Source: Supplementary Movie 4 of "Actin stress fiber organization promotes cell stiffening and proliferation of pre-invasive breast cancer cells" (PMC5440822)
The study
The authors use MCF10A human breast epithelial cells carrying ER-Src, a fusion of the v-Src oncogene and the oestrogen receptor ligand-binding domain that is switched on by tamoxifen (TAM). They study how Src activation affects the actin cytoskeleton, cell mechanics and cell behaviour.

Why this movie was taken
It shows ER-Src cells grown in three dimensions in Matrigel (reconstituted basement membrane) as an acinus, a ball-like multicellular structure, and treated with TAM. A separate movie shows the control treated with the vehicle, ethanol. Single panel, transmitted-light DIC, 10x objective, no fluorescent marker; grey levels reflect optical contrast only. The methods give 30 min between frames for 3D cultures and the caption gives 65 h of treatment. The printed clock starts at 01:00 and ends at 07:00; with 133 frames it appears to be hours:minutes restarting after 60 h, so the end is probably 67 h. Whether clock zero is the moment of TAM addition is not stated. No scale bar.

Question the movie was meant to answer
Do the shape and organisation of the acinus and its cells change over time under TAM, and if so how and when?

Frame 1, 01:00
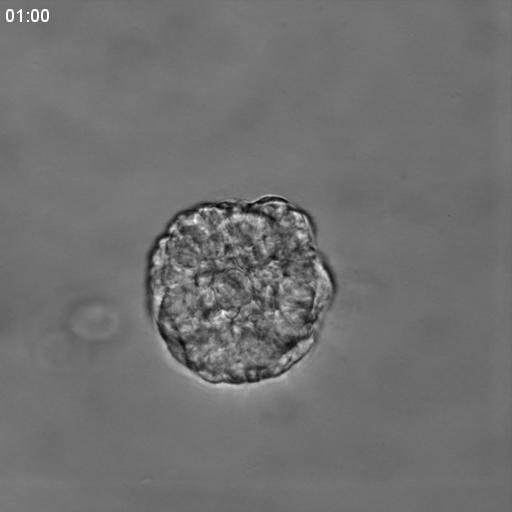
The MCF10A cells have built a compact, closed acinus, in which cohesion between cells and attachment to matrix still hold a nearly round shape. In such acini, E-cadherin junctions generally bind neighbours together while integrins anchor the outer cells to basement-membrane proteins. Contractile cortical actomyosin keeps the surface taut, and in normal MCF10A acini proliferation falls as they mature and central cells die to open a lumen.

The experiment adds an oncogenic switch: ER-Src is held inactive, largely by chaperones, until TAM binds the receptor domain and frees the kinase. Active Src phosphorylates junction, focal-adhesion and actin-regulating proteins, so the test is whether this architecture survives.

Here the boundary is continuous and mostly smooth, with flattened cells along parts of the rim and a few shallow bulges where individual surface cells probably protrude. No cell is visibly leaving and no protrusion enters the gel. The interior is crowded with cell outlines and shows no clear lumen, although overlapping cells above and below could hide one. This is effectively the early reference state. Src may already be active, since the time of TAM addition relative to the clock is unknown, but any activity has not visibly broken up the acinus.

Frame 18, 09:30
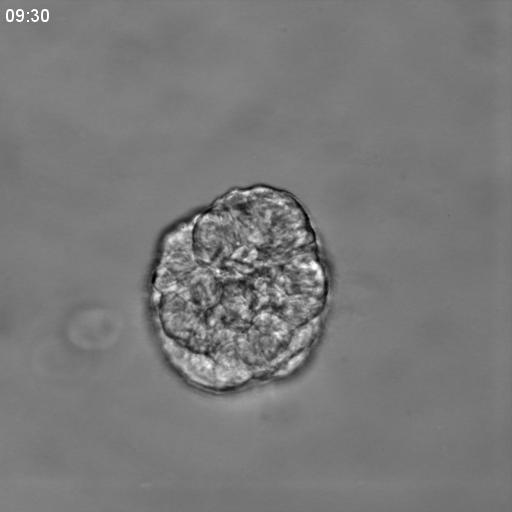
The acinus is remodelling while staying cohesive: its cells shift relative to one another, and the near-sphere becomes a lobed, slightly elongated body. By 02:30 a group of cells bulges out beside a cleft. The lobe then broadens, and by 09:30 the outer notch has largely smoothed over, although a curved boundary still sets this group apart inside the acinus. That favours rearrangement within a connected tissue over cells breaking away.

A paler, smoother layer also becomes prominent between the dense cell mass and the outer edge, first along one flank and then thickest at the pole opposite the lobe. It is probably flattened outer cells spreading or crawling around the core, though fluid between layers could look similar. The profile grows by about a tenth.

Src-driven turnover of junctions and altered actomyosin tension could loosen cells this way, but the early changes need not be oncogenic: an ethanol-treated acinus filmed by the same authors also grows at this stage, and notches within its first day. Turning in the plane of view is slight here, so it does not explain the lobe, although tilting in depth could help bring it into profile. No cell visibly invades the gel, and no clear lumen opens.

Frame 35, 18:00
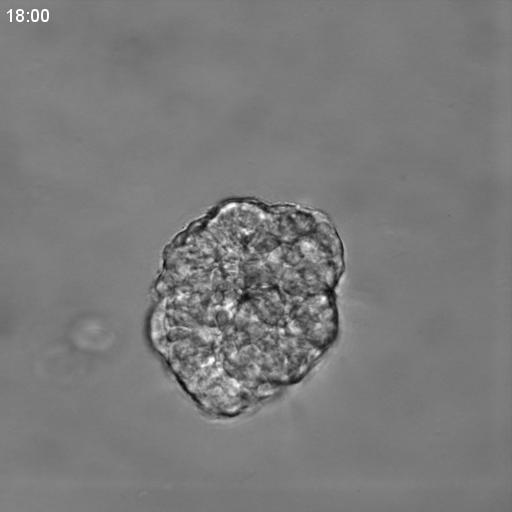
The acinus keeps remodelling as one cohesive tissue, and its surface loses more of its even curvature. The curved boundary that set the early lobe apart fades by about 14:00 as those cells merge with their neighbours. Meanwhile a small bulge with a notch above it rises on one flank by 13:30. The notch smooths out by 16:30 as the acinus becomes angular, but a pale cap persists on the bulge, shifts along the flank and still projects at 17:30. The bulge is thus displaced and flattened more than reabsorbed, which suggests surface cells sliding over their neighbours under uneven cortical tension, probably with junctions that remodel without letting go.

The pale layer at the pole stays broad until about 16:30, and by 18:00 granular, cell-packed tissue reaches most of the edge, now scalloped into several lobes with a notch on one flank. Core cells may have moved outward or the acinus turned, but a focus shift just before 18:00 probably exaggerates this late step. The profile is slightly larger, compatible with spreading or proliferation, though no division is resolved. No cell detaches or invades the gel, and no lumen is evident. The ethanol-treated acinus also grows and forms a flank notch at about this time, so this stage cannot be credited to Src.

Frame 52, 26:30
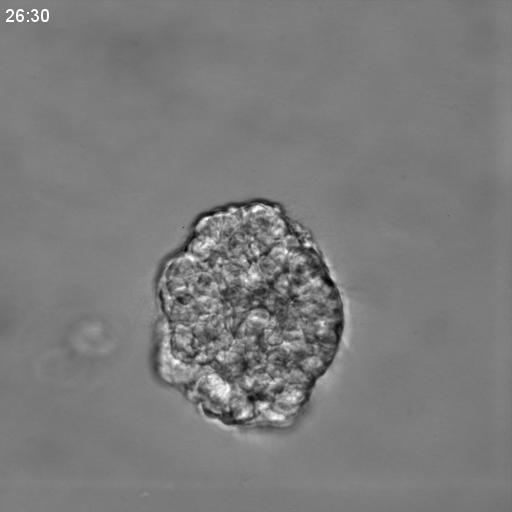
The acinus keeps circulating cells over its surface, and late in the interval its rim becomes knobbly as cells there round up. By 19:30 a thin, smooth crescent stands out against the dense core on one shoulder. It narrows, shifts along the flank by 22:00, and is no longer distinct by 23:30, leaving an even contour and a small notch. Its sharp outer edge and movement favour flattened cells gliding over the core and reintegrating, rather than trapped fluid, though whole-acinus rotation could carry them.

From 25:00 a new pale bulge emerges at the opposite lower flank, enlarging by 26:30 beside bright, rounded cells near the pole. Weaker neighbour adhesion or higher cortical contractility, both plausible Src effects, could let cells bulge like this; mitotic rounding or a focus change could look similar.

Overall size barely changes, arguing against sustained expansion in this plane. All bulges stay attached, no invasion is seen, and no lumen is evident.

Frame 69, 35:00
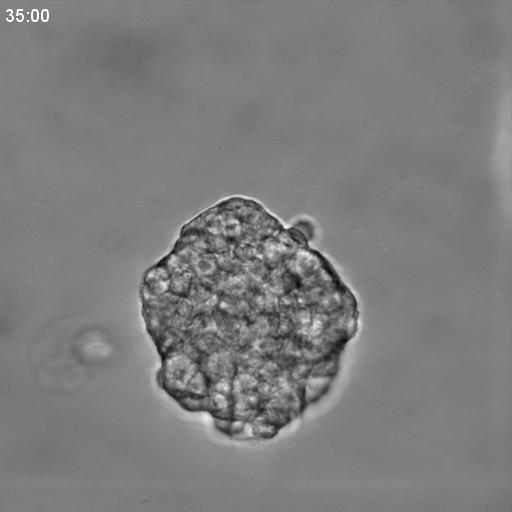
The acinus loosens locally at its surface while its bulk stays cohesive. For the first time material reaches clearly beyond the rim: from the upper shoulder, where small granular bodies already lay, a knob at 29:00 becomes a stub by 29:30 and a ragged, branched process by 31:00. It retracts into a rounded, attached body by 32:00, extends a pointed process again from 33:30 to 34:30, then rounds up once more by 35:00. Two extension-retraction cycles favour a living cell probing the matrix, with actin-driven extension alternating with contraction, over a body that is simply dying or being shed. It gains no ground, so this is not established invasion.

Beside it, the upper pole bulges into a cleft-bounded dome from 31:00 to 33:30, then blends into a blunt peak. The earlier pale bulge is also replaced by dense cells, while a thin pale layer appears on the opposite lower flank. Such exchange suggests junctions that yield and re-form under uneven actomyosin tension, plausibly Src-driven.

The profile is now more angular and about 15% larger. More than half of that gain precedes a focus change at 30:30, so real spreading or growth contributes; the ethanol-treated acinus grows too, but shows only a low, smooth bump and no ragged process. No lumen is evident.

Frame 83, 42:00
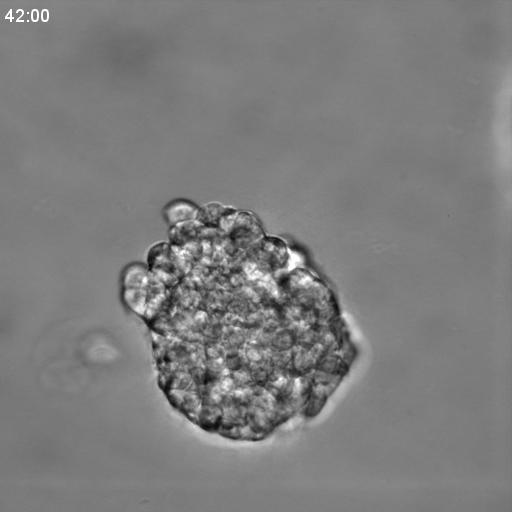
The acinus passes from broad lobing to bulging of individual cells and small groups: surface cells round up and project while the core stays packed. Pale, rounded bodies appear along one flank by 37:30. By 38:30 several stand clear of the rim at separate sites. One low on the flank shrinks and is gone from profile by 42:00, whereas the mid-flank bulge enlarges into a lobe of probably two or more cells, and another stays attached near the upper pole.

By 42:00 the upper half is cobbled with deep clefts, while the opposite lower flank is flatter and drawn to a corner. This polarity suggests cell-cell cohesion is failing unevenly. Src-driven junction weakening plus high cortical contractility would round cells this way, though mitotic rounding or blebbing and extrusion of dying cells remain possible.

The shoulder body seen at 35:00 becomes a broader bulge by 36:00, which makes simple shedding less likely. No cell migrates into the gel, the overall size is little changed, and no lumen is evident.

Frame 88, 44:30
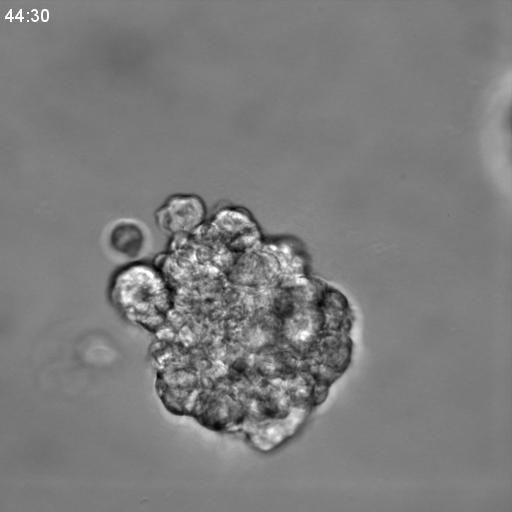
The acinus now begins to lose cohesion at the level of single cells: for the first time a cell appears to separate from it. A rounded cell in the niche between the upper-pole body and the mid-flank lobe protrudes by 42:30, draws partly back by 43:30, reaches a narrow contact by 44:00 and stands clear at 44:30, although a link outside the focal plane could remain. Its neighbours are rounding up too. The polar body sits on a narrow neck at 44:00, then is about half as wide again and lumpy at 44:30, so it may hold two cells, while the mid-flank lobe swells above a pinched base.

The halting release suggests a contest between cortical tension and residual adhesion that tension finally wins, as Src-driven E-cadherin loss and actomyosin contraction could produce. In a zebrafish epithelium, v-Src cells are extruded alive as a contractile ring tightens at their junctions [PMC6224566]. Here the freed cell is smooth and shows no protrusions, so extrusion of a dying cell is as plausible as escape of a living one; directed invasion is not shown.

Cobbling also spreads: the drawn-out corner on the opposite flank gives way to rounded bulges, while a pale, pointed group pushes out at the lower pole from 44:00. The core remains packed.

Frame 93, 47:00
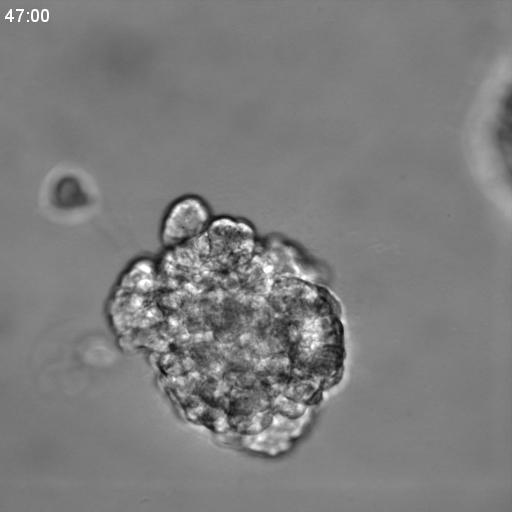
The detached cell now travels away from the acinus, so separation has become dispersal. It moves outward at every step, fastest at first and then at a near-steady pace, covering about two of its own diameters by 47:00, while the blurred body beside the acinus stays put, which argues against bulk gel drift. The cell turns from round to angular, pointed on its rear side, and from about 46:00 a faint line runs back toward the acinus, probably a retraction fibre or a track in the matrix. This makes passive extrusion of a dying cell, which I earlier held equally plausible, less likely. Rounded, actomyosin-driven migration fits, but no leading protrusion is resolved.

Its neighbours do not follow: the mid-flank lobe loses its pinched base and spreads back broadly against the acinus, and the polar cell stays attached. The opposite flank smooths into a rounded contour by 46:00. Adhesion therefore still re-forms in places, and Src-driven loosening, if responsible, remains uneven.

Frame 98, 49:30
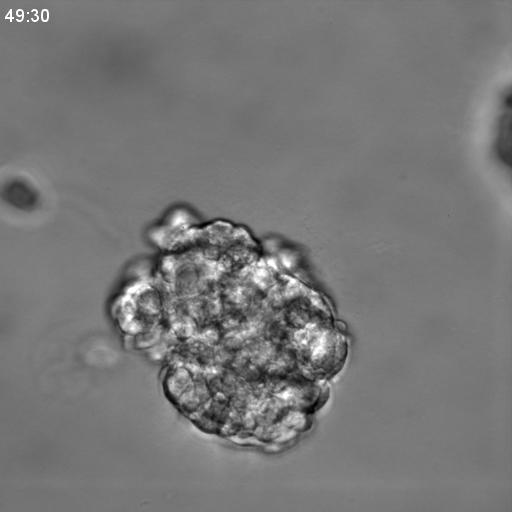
The detached cell keeps migrating, while the acinus goes on splitting into lobes without releasing another cell. The migrant moves outward at a fairly steady pace, covering roughly another one and a half of its own diameters, and becomes oval along its path. The faint line behind it lengthens with it, as a retraction fibre or a track left in the matrix would. Sustained travel further favours a living, motile cell, although no leading protrusion is resolved.

The re-adhesion I noted in the mid-flank lobe does not last: a cleft deepens beneath it from 47:30, leaving a smaller lobe set apart. The opposite flank, smooth at 47:00, buds a tiny, bleb-like projection by 48:00 and is divided by notches into rounded groups by 49:30. Meanwhile the pale lower-pole group flattens into a thin rim, and the polar cell turns from round to angular, still attached, as it drifts out of focus. Junctions are probably yielding and re-forming under uneven actomyosin tension, consistent with Src activity.

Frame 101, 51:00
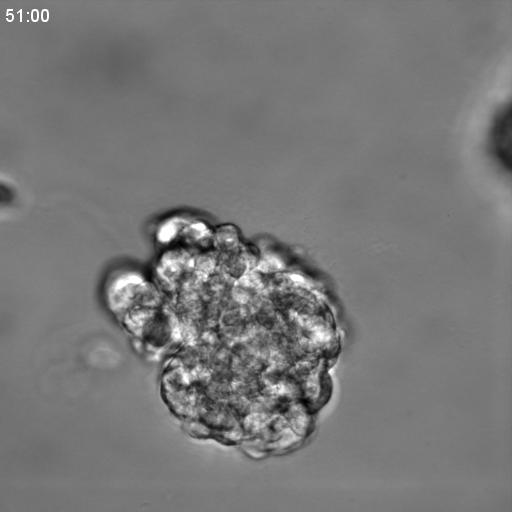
The acinus keeps breaking up into rounded cells and small groups, mainly along the upper pole and flank, but still holds them. The smooth cap at the upper pole raises a small bump by 50:00, and by 50:30 small spheres bead its edge; one remains distinct at 51:00. They look smaller than the migrant, so blebs or fragments of a dying cell are as plausible as whole cells rounding up. The polar cell merges into a broader, out-of-focus body that stays attached.

The mid-flank lobe extends along the flank, and a deep cleft separates its upper part from the core, while its base stays joined. On the opposite lower flank, a cell swells outward by 50:30 and then partly flattens by 51:00. This half-hour give and take suggests actomyosin tension working against weakened but still re-forming junctions, as Src activity could cause.

The migrant continues outward, more slowly than before, and is leaving the field with its faint trail still visible. No second cell escapes.

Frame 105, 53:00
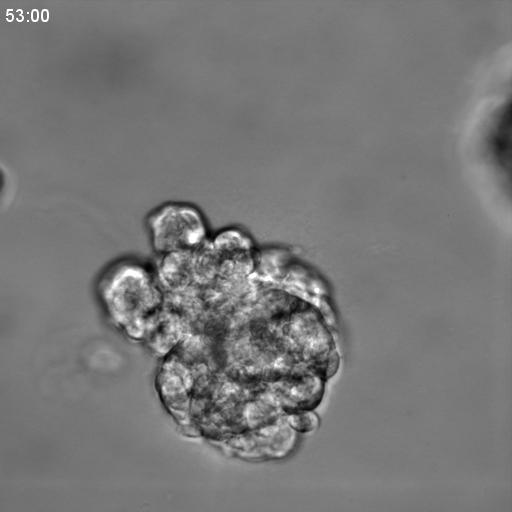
The acinus is now dividing into lobes through its body as well as at its rim, yet it still holds every cell. From 52:00 a dark furrow forms across the lower third, and by 53:00 a sharp curved edge also sets a pale outer layer apart from the core on the upper shoulder. These are probably clefts where groups of cells lose contact with each other, though lobes overlapping in depth or a slight focus change could sharpen them.

The polar body rounds into a distinct, probably single cell by 51:30, then turns angular while keeping a broad attachment. Beside it, the bump enlarges into a cell-sized dome, so here a whole cell rounding up now looks likelier than a bleb. The upper part of the mid-flank lobe also rounds up.

A small sphere buds at the lower flank from 52:30, possibly a bleb or a small cell. Weakened junctions under high cortical tension, plausibly Src-driven, would fit. The migrant has almost left the field.

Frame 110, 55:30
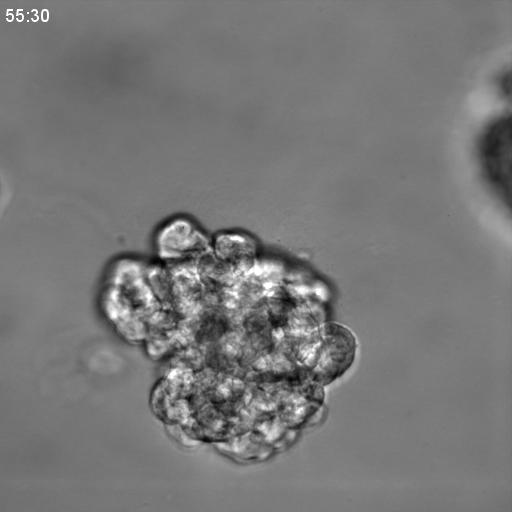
The acinus deepens its split into upper and lower lobes and pushes a new cell outward where the split meets the rim. From a shallow crescent at 53:00, a smooth body swells on the flank at the outer end of the dark furrow, angular by 54:30 and a rounded, cell-sized, still attached bulge by 55:30. Steady growth over 2.5 h is too slow for an ordinary bleb, which cycles within minutes, so a whole cell losing neighbour contacts and being squeezed out by cortical tension is likelier. The furrow persists and the notch on the opposite flank deepens, strengthening the case for a real cleft.

Elsewhere the change is give and take: the lower-flank sphere flattens into a pale, low bulge, the polar cell draws closer to the core, and the curved edge on the upper shoulder fades by 55:30, perhaps through re-adhesion or focus.

A cell, probably the migrant, comes back into view at the field edge from 53:30. It is rounded at first, elongated along the edge at 54:30, and almost gone at 55:00. The surrounding gel stays still meanwhile, so the movement belongs to the cell and is not strictly outward, which supports active motility.

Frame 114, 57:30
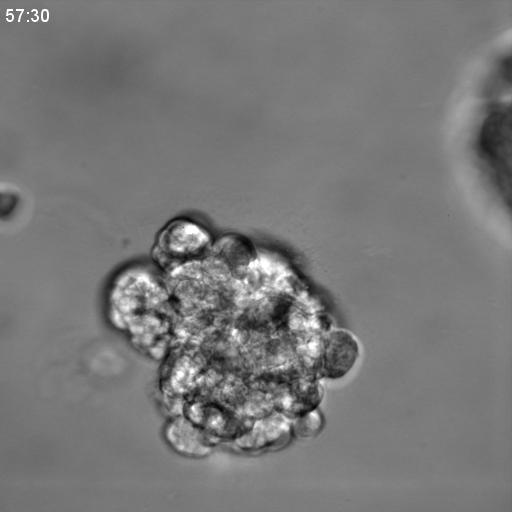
The acinus is shedding its compact form into rounded surface cells, though none detaches. The cell at the outer end of the furrow goes through a cycle: it is broad-based and angular at 56:30, then nearly spherical with a narrower contact by 57:30. Cortical tension is probably peeling it from its neighbours while the remaining junctions still hold.

The small lower-flank sphere returns by 56:00 and persists to 57:30; lasting this long makes a single short-lived bleb unlikely. Pale cells at the lower pole round into separate bulges from 57:00. The upper dome flattens by 56:30, and at 57:30 a darker, rounded, cell-sized body stands in its place, either the same cell rounding up or another arriving from a different depth. The mid-flank lobe becomes more compact, with a constricted inner boundary.

The furrow blurs by 57:30 and the opposite notch becomes shallower, so my case for a lasting split is weaker; partial re-adhesion or a focus change could explain this.

The body at the field edge, probably the migrant, enters rounded at 56:00, looks elongated or two-lobed at 56:30, leaves by 57:00 and returns rounded at 57:30. This suggests shape change with circling or back-and-forth motility rather than steady outward travel, and the two-lobed shape leaves room for a pair of cells.

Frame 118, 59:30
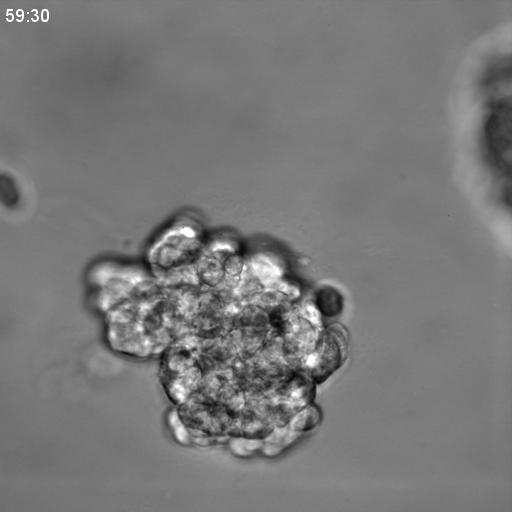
The acinus now carries a second loosely held cell, which travels along its surface. The dark body beside the upper pole at 57:30 is no longer there at 58:00, when a dark lens lies further along the upper shoulder. A dark, cell-sized body follows the rim at 58:30, is ringed by a pale halo and seems clear of the rim at 59:00, and lies against the rim just above the furrow-end cell by 59:30. If this is one cell, it covers about four of its own diameters in 2 h and then slows, which suggests crawling over neighbours with little adhesion. It is out of focus, so rolling or cells arriving from another depth remain possible, and lasting separation is not established.

The furrow-end cell does the opposite: nearly spherical at 57:30, it flattens onto the flank from 58:00, so its peeling was reversible, probably through renewed adhesion.

The mid-flank lobe resolves into two rounded units by 58:30, then extends outward by 59:30 while its inner boundary opens into a broad bridge with the core. Cells may be streaming into it as a group. Two small spheres persist below the upper dome, while the lower-pole bulges sink into a thin, uneven rim. Junctions still re-form as the outline becomes more lobed, consistent with uneven, plausibly Src-driven loosening.

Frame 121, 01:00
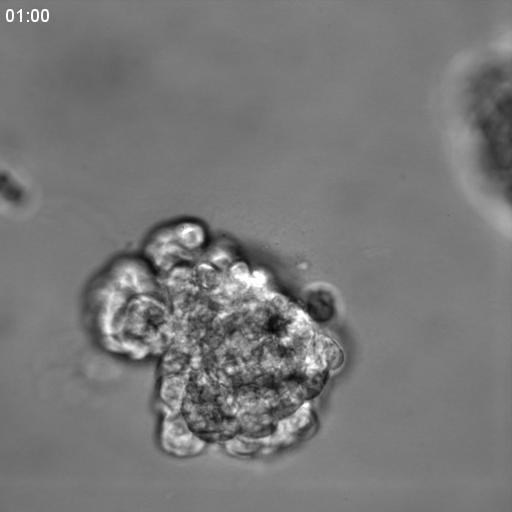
The acinus compartmentalises further: the mid-flank lobe pulls itself into a rounded unit while the main body becomes smoother and more angular. Its two parts at 59:30 gather together by 00:30 (clock restarted), and by 01:00 a dense, arc-bounded cell or small cluster sits against a paler outer cap, with a cleft cutting in above. The broad bridge I read as cells streaming outward therefore did not lead to further extension; cohesion within the lobe probably now exceeds its adhesion to the core, although overlap in depth could mimic the inner boundary.

The main body fills out along the opposite flank, its notch softening as the furrow-end cell becomes a shallow corner. A pale cell at the lower pole swells steadily into a rounded bulge, and the polar cell carries a small sphere by 01:00, possibly a bleb. The dark shoulder cell stays close to the rim, so escape remains unproven.

The probable migrant keeps a regular rhythm: almost out of view at 00:00, rounded at 00:30 and elongated at 01:00, the same sequence that has recurred about every 1.5 h since 56:00. Such a cycle suggests a cell, or a pair of cells, turning in place rather than wandering, although sampling every 30 min could hide a faster cycle.

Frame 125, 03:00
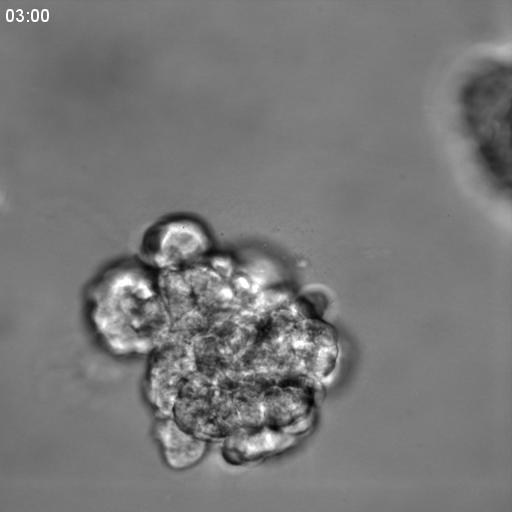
The acinus now divides more clearly into rounded compartments, yet all of them stay attached. The furrow across its lower third, whose blurring had weakened my case for a lasting split, sharpens again from 02:00, and by 03:00 it sets off a sausage-shaped lower lobe. This favours a recurring boundary of weak adhesion between cell groups, though lobes overlapping in depth remain possible.

The mid-flank lobe compacts into a near-sphere by 02:00 and its inner arc is lost. Cells there probably hold each other more tightly than they hold the core, while cortical tension minimises their surface. The polar body's small sphere grows into a smooth, cell-sized cap by 02:30, so my bleb reading now looks unlikely, and at 03:00 a dark, rounded swelling appears against its side.

At the lower pole, one cell draws out into a tapered bulge, and a gap separates it from the neighbouring pale group, whose tip carries a dark, rounded cell from 02:00. An out-of-focus bulge swells on the upper shoulder, while the dark cell there becomes partly overlapped by the rim, making escape less likely. The probable migrant makes one more rounded appearance at 02:00 and is gone by 03:00. Uneven, plausibly Src-driven loosening still fits.

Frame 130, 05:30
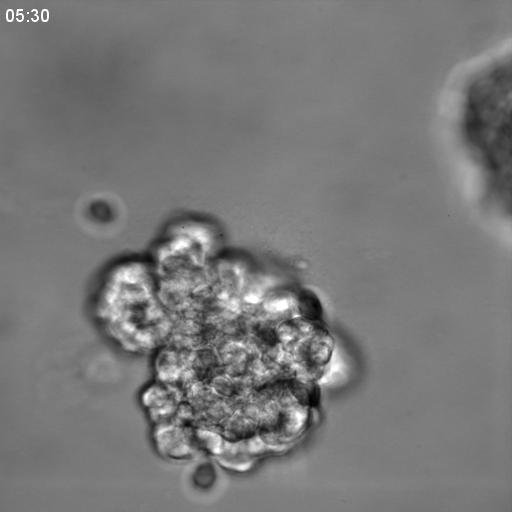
The acinus releases a second body and is close to releasing a third, so detachment is no longer a single event. Where a dark swelling lay against the polar cap at 03:00, a small, round, dark body sits beside the cap at 03:30, stands clear by 04:00, and moves a little under two of its own diameters outward by 05:30, slowing as it goes. It is somewhat smaller than the first migrant, but starts at a similar speed, so a whole, living cell is plausible, although no protrusion or trail is resolved.

The dark, rounded cell at the tip of the pale lower-pole group is squeezed into the gap between the groups by 04:00, emerges by 05:00, and by 05:30 barely touches the rim. Its long stay at the surface as a whole, cell-sized body argues against a shed fragment, though an extruded dying cell is possible. A bright, out-of-focus body also bulges beside the furrow-end cell from 04:00.

Cells along the lower flank round into separate, cell-sized bulges by 05:30, probably as weakened junctions yield to cortical tension. Meanwhile, the tapered bulge shortens, the polar cap broadens into the tissue beneath, and the sausage-shaped lobe loses its sharp outline, leaving the furrow clearest at one end. Cohesion therefore still re-forms locally, consistent with uneven, plausibly Src-driven loosening.

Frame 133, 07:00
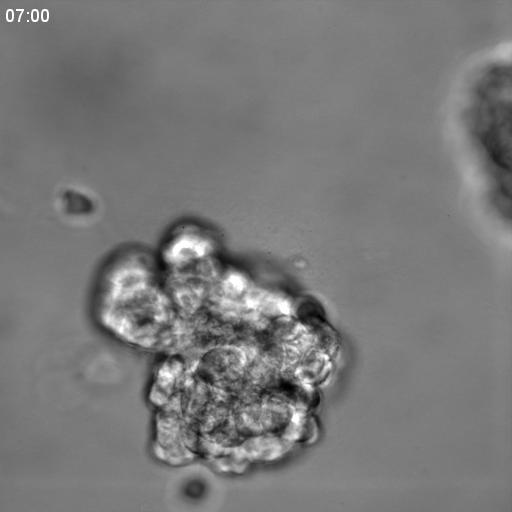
The acinus completes a third detachment, and its second escapee now behaves like a living, motile cell. The body at the lower pole loses its last visible contact by 06:00, then drifts slowly outward, still round, so an extruded dying cell remains possible. The second body creeps until 06:30, then advances about three quarters of its diameter by 07:00 and becomes wedge-shaped, tapered toward the acinus. That burst and shape change suggest actomyosin-driven motility, though no protrusion is resolved.

The polar body narrows between deep clefts by 06:30, while the mid-flank lobe elongates beside it. Yet the rounded lower-flank cells flatten into a straighter edge, so adhesion still re-forms locally. The bright body beside the furrow-end cell fades after 06:00 and is lost by 07:00, behind neighbouring cells or out of focus.

Over the movie, a near-sphere becomes a lobed, cobbled mass that sheds cells late, without collective invasion or a visible lumen. The ethanol-treated acinus also enlarges and forms broad lobes, but keeps a smooth rim and sheds no visible cell over the same period. Cobbling and cell release are therefore the changes best attributed to TAM; Src-driven junction loosening under uneven tension fits them, though one acinus per condition is compared.

